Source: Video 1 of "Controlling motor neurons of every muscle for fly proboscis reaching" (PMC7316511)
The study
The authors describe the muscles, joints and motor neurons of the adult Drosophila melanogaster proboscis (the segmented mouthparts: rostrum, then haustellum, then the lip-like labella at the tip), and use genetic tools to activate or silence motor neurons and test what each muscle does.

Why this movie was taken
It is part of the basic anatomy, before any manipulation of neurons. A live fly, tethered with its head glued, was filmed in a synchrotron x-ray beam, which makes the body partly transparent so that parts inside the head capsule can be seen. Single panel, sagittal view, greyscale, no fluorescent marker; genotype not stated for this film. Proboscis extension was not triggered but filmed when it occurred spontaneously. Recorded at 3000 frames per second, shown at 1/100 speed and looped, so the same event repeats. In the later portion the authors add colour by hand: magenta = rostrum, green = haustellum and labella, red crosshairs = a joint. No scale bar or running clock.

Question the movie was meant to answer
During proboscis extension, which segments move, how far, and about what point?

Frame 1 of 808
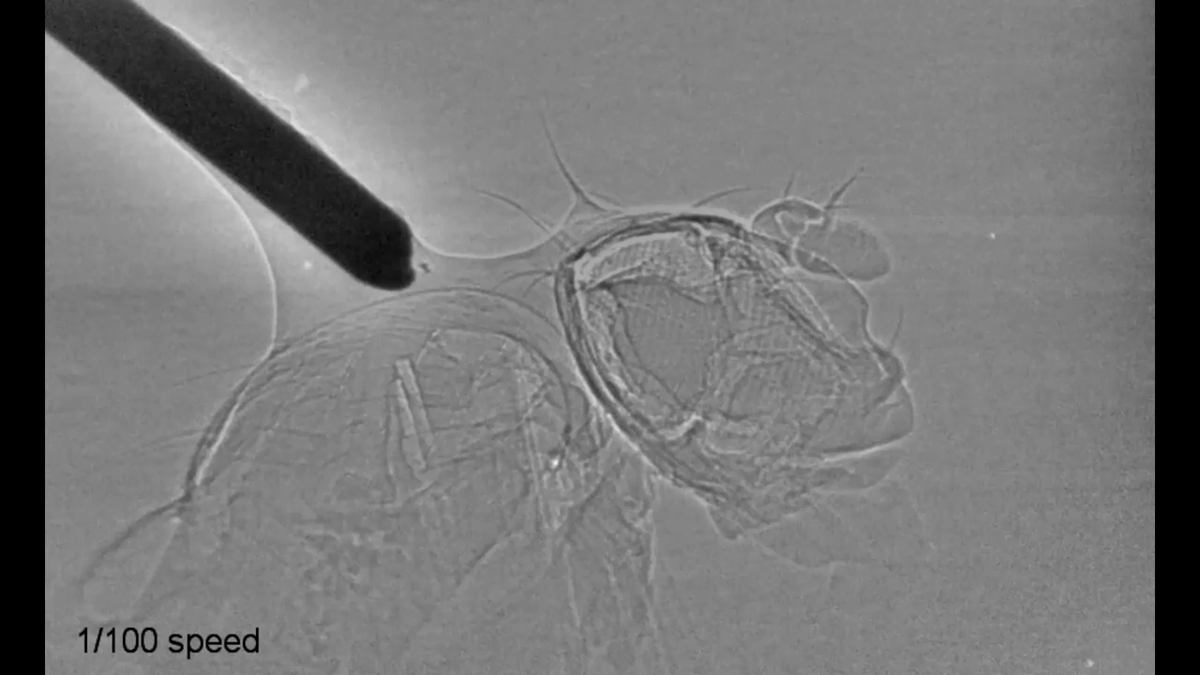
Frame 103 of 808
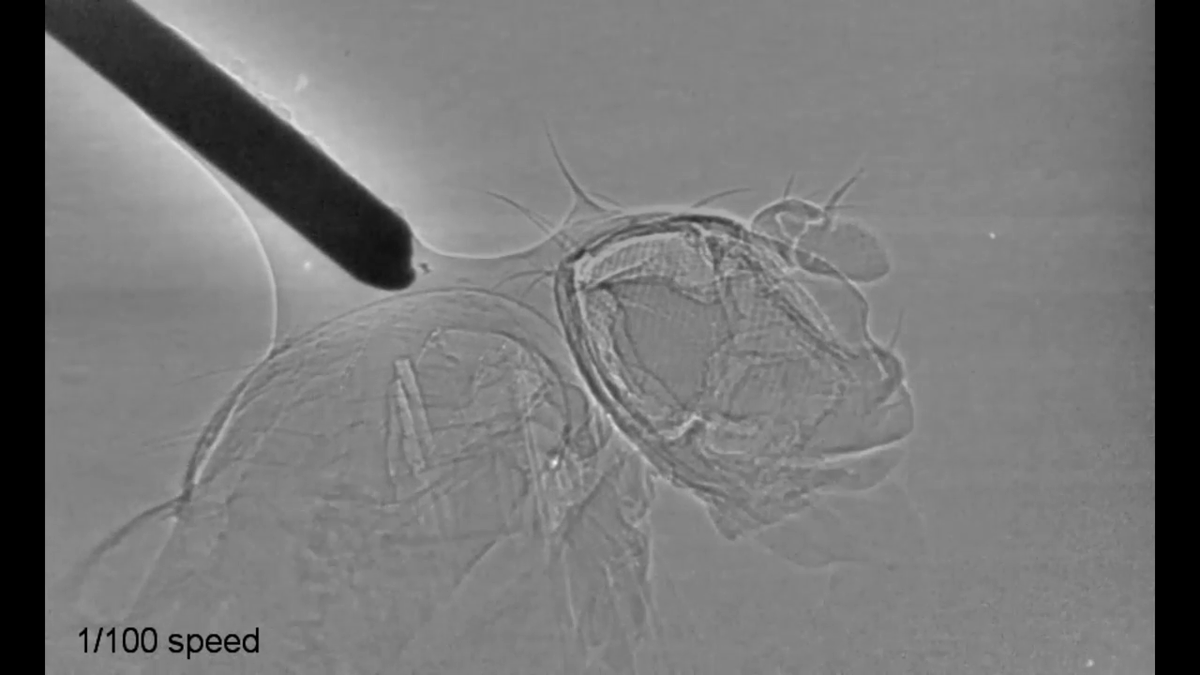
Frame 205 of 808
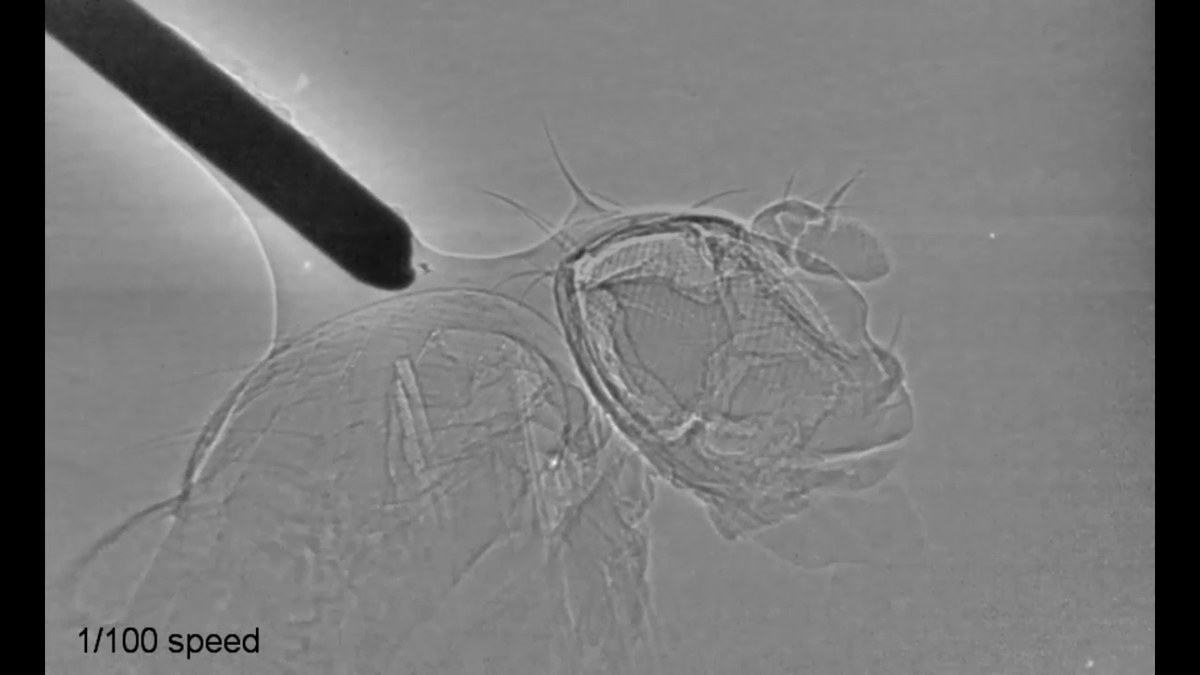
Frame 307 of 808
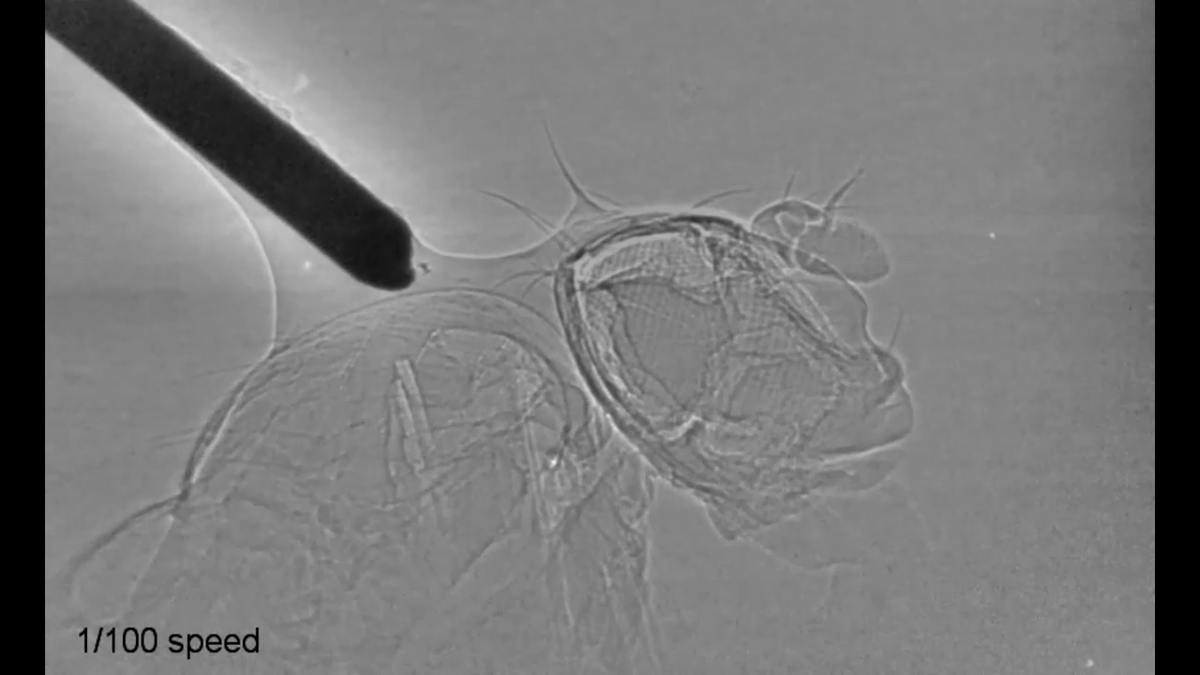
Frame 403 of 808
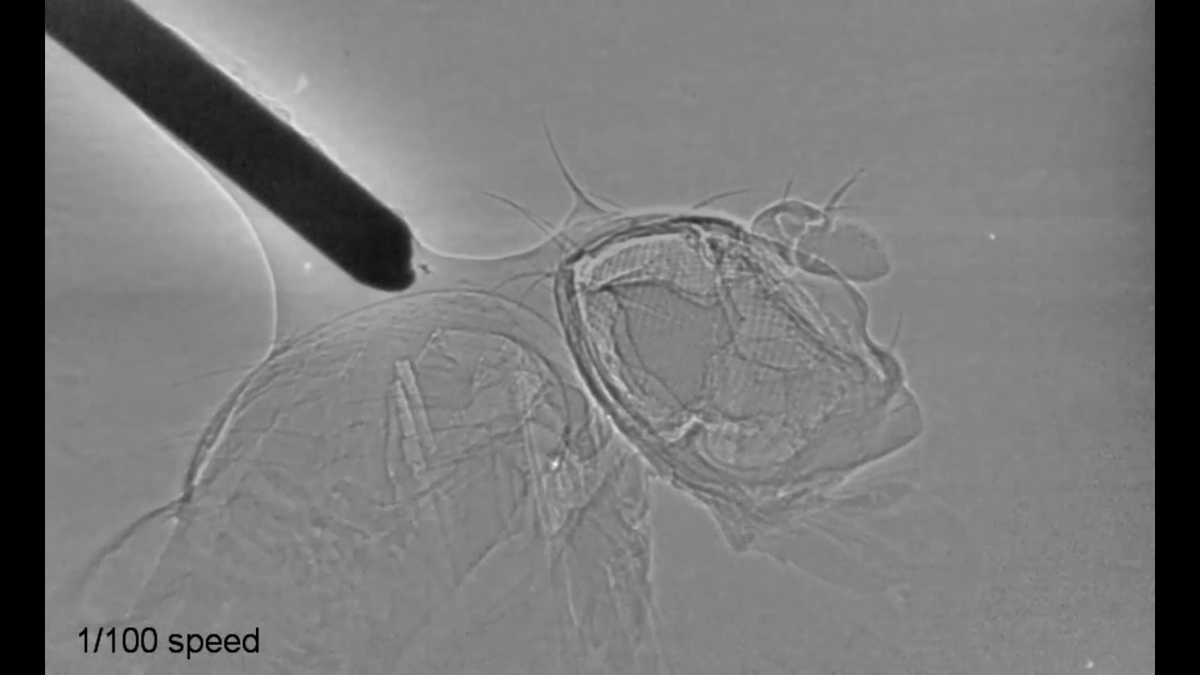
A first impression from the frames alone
The haustellum–labella corner makes the extra outward shift too, so the tip seems to translate rather than swell. Seen in frames: in the untraced passes, the corner between haustellum underside and labella moves forward and slightly down by clearly more than a ten-degree turn about the front hinge predicts. In the traced passes (for example frames 405 and 505), the labella's front edge and rear notch advance by similar amounts. Inference: swelling or unfolding of the labella should mainly widen or reshape them and leave the corner close to rigid carriage. A shift of the whole distal unit along the haustellum fits better, by sliding or lengthening of the haustellum on soft membrane. A translational component is not part of a pure hinge description of extension.

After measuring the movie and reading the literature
Fly's lips tilt early; whole-tip sliding not supported
In one filmed movement of one fly, the corner behind the lips moves further than the rostrum hinge predicts, and its motion fits the lips tilting about their own known joint better than the whole tip sliding outward.

This rests on one x-ray event in one fly. A second event, tracking of points inside the labella, a recording of muscle activity and a measurement of Video 19 are all missing, so what follows is the better of several readings, not a demonstration.

The observation holds in 1 of 1 event. The rostrum turns 10.5 degrees, and after that is removed the corner between haustellum underside and labella still moves about 29 pixels forward and slightly down. A second tracker agrees. The four untraced loops replay the same event, so their agreement is no replication. The authors' outlines give about 20 pixels.

The sliding interpretation is not supported. If the whole tip slid, all points should share the shift. A dark mark at the base of the underside stays almost with the rostrum, although whether it lies on haustellum or rostrum is unknown. The front edge of the labella advances about 3 pixels at its top and 20 lower down. At the end, pure translation of the labella misses its front edge by 7.2 pixels; a front-up turn of 20 to 30 degrees misses by 3.9 to 3.4 and places the centre near the dorsal distal haustellum. The rear edge ends about 22 degrees further front-up. Figure 9 draws a labellar joint and swing of that kind, and in Video 19 the labella swing forward when their extensor is activated (by eye).

Several measurements count against this. Halfway through, a tilt hardly improves on translation (2.0 to 2.4 against 2.6 pixels), and turns of 15 degrees or more fit worse. The late fit keeps a bias of about 3 pixels and reached no optimum. The front edge tilts only 8 degrees, the rear-edge angle is noisy, and the patch round the corner turns just as the rostrum does. The hand traces end without a net labellar tilt. A dorsal spot and the palp drop 10 to 13 pixels, so the haustellum may open slightly. The base-to-corner distance grows by about a fifth, so some unfolding of the underside is possible.

I put labellar extension at about 65%; that muscle 6 causes it here is untested. The paper says this clip shows little labellar extension. Labellar extension is known from it and from Schwarz and colleagues, who saw it precede haustellum extension in 4 of 93 stimulations. What remains new is one measured, early labellar tilt, if it is a tilt. No viewed figure shows this x-ray recording.

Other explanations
Uniform sliding of haustellum plus labella: for, the residual lies along the underside (about 27 deg), mid-event translation fits almost as well (2.6 px), hand traces show no net labellar turn; against, the base mark barely moves, the upper front edge lags (3 versus 20 px), late translation misses by 7.2 px. About 10%.
Lengthening or unfolding of the ventral haustellum between base mark and corner: for, their separation grows by about 20% over frames 25-99; against, alone it does not tilt the rear edge. It may accompany the tilt. It is unknown whether the mark lies on haustellum or rostrum cuticle. About 15% as main cause.
Opening of the rostrum-haustellum joint: for, the dorsal spot and palp drop 10-13 px; against, a rear joint would move the corner across, not along, the residual (geometry inferred). About 4% as main cause, a few degrees as an addition is likely.
Labellar swelling, about 3%: corner and front edge both advance, but a reshaped edge could mimic part of the tilt. 
Out-of-plane motion or labellar spreading, about 3%: rostrum registers well (q 0.96-0.99); labellar spreading cannot be excluded in one view.

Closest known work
PMC7316511 (source, opened): same clip; describes labellar extension by muscle 6 about its own joint, but calls it little in Video 1 and gives no measurement in the passages read.
PMC5315463 (Schwarz et al. 2017, opened, passages): nearest independent result; names labella extension as a step after rostrum lifting and haustellum extension, and reports labella before haustellum in 4 of 93 stimulations. Same: labellar extension as a separate step, sometimes early. Left as new: only a measured early labellar tilt in one spontaneous extension seen by x-ray, 1 event.
PMC9882754 and PMC3384023: seen in search results only, not opened.

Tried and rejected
Rigid fit of the whole green trace: poor (4.6 px rms), 5% size gain in similarity fit, partly because its upper boundary is drawn against the rostrum. Traced-pass timing (shift first, turn later) not adopted: raw registration shows both growing together, shift moderately front-loaded. Plain edge points (under_mid, bulge, front_mid, int1) discarded for drift along edges. Front-edge patch registration, 28 deg, slid along the edge and was not used. Kymographs ambiguous. First base point sat on a featureless edge early, replaced by the dark mark.

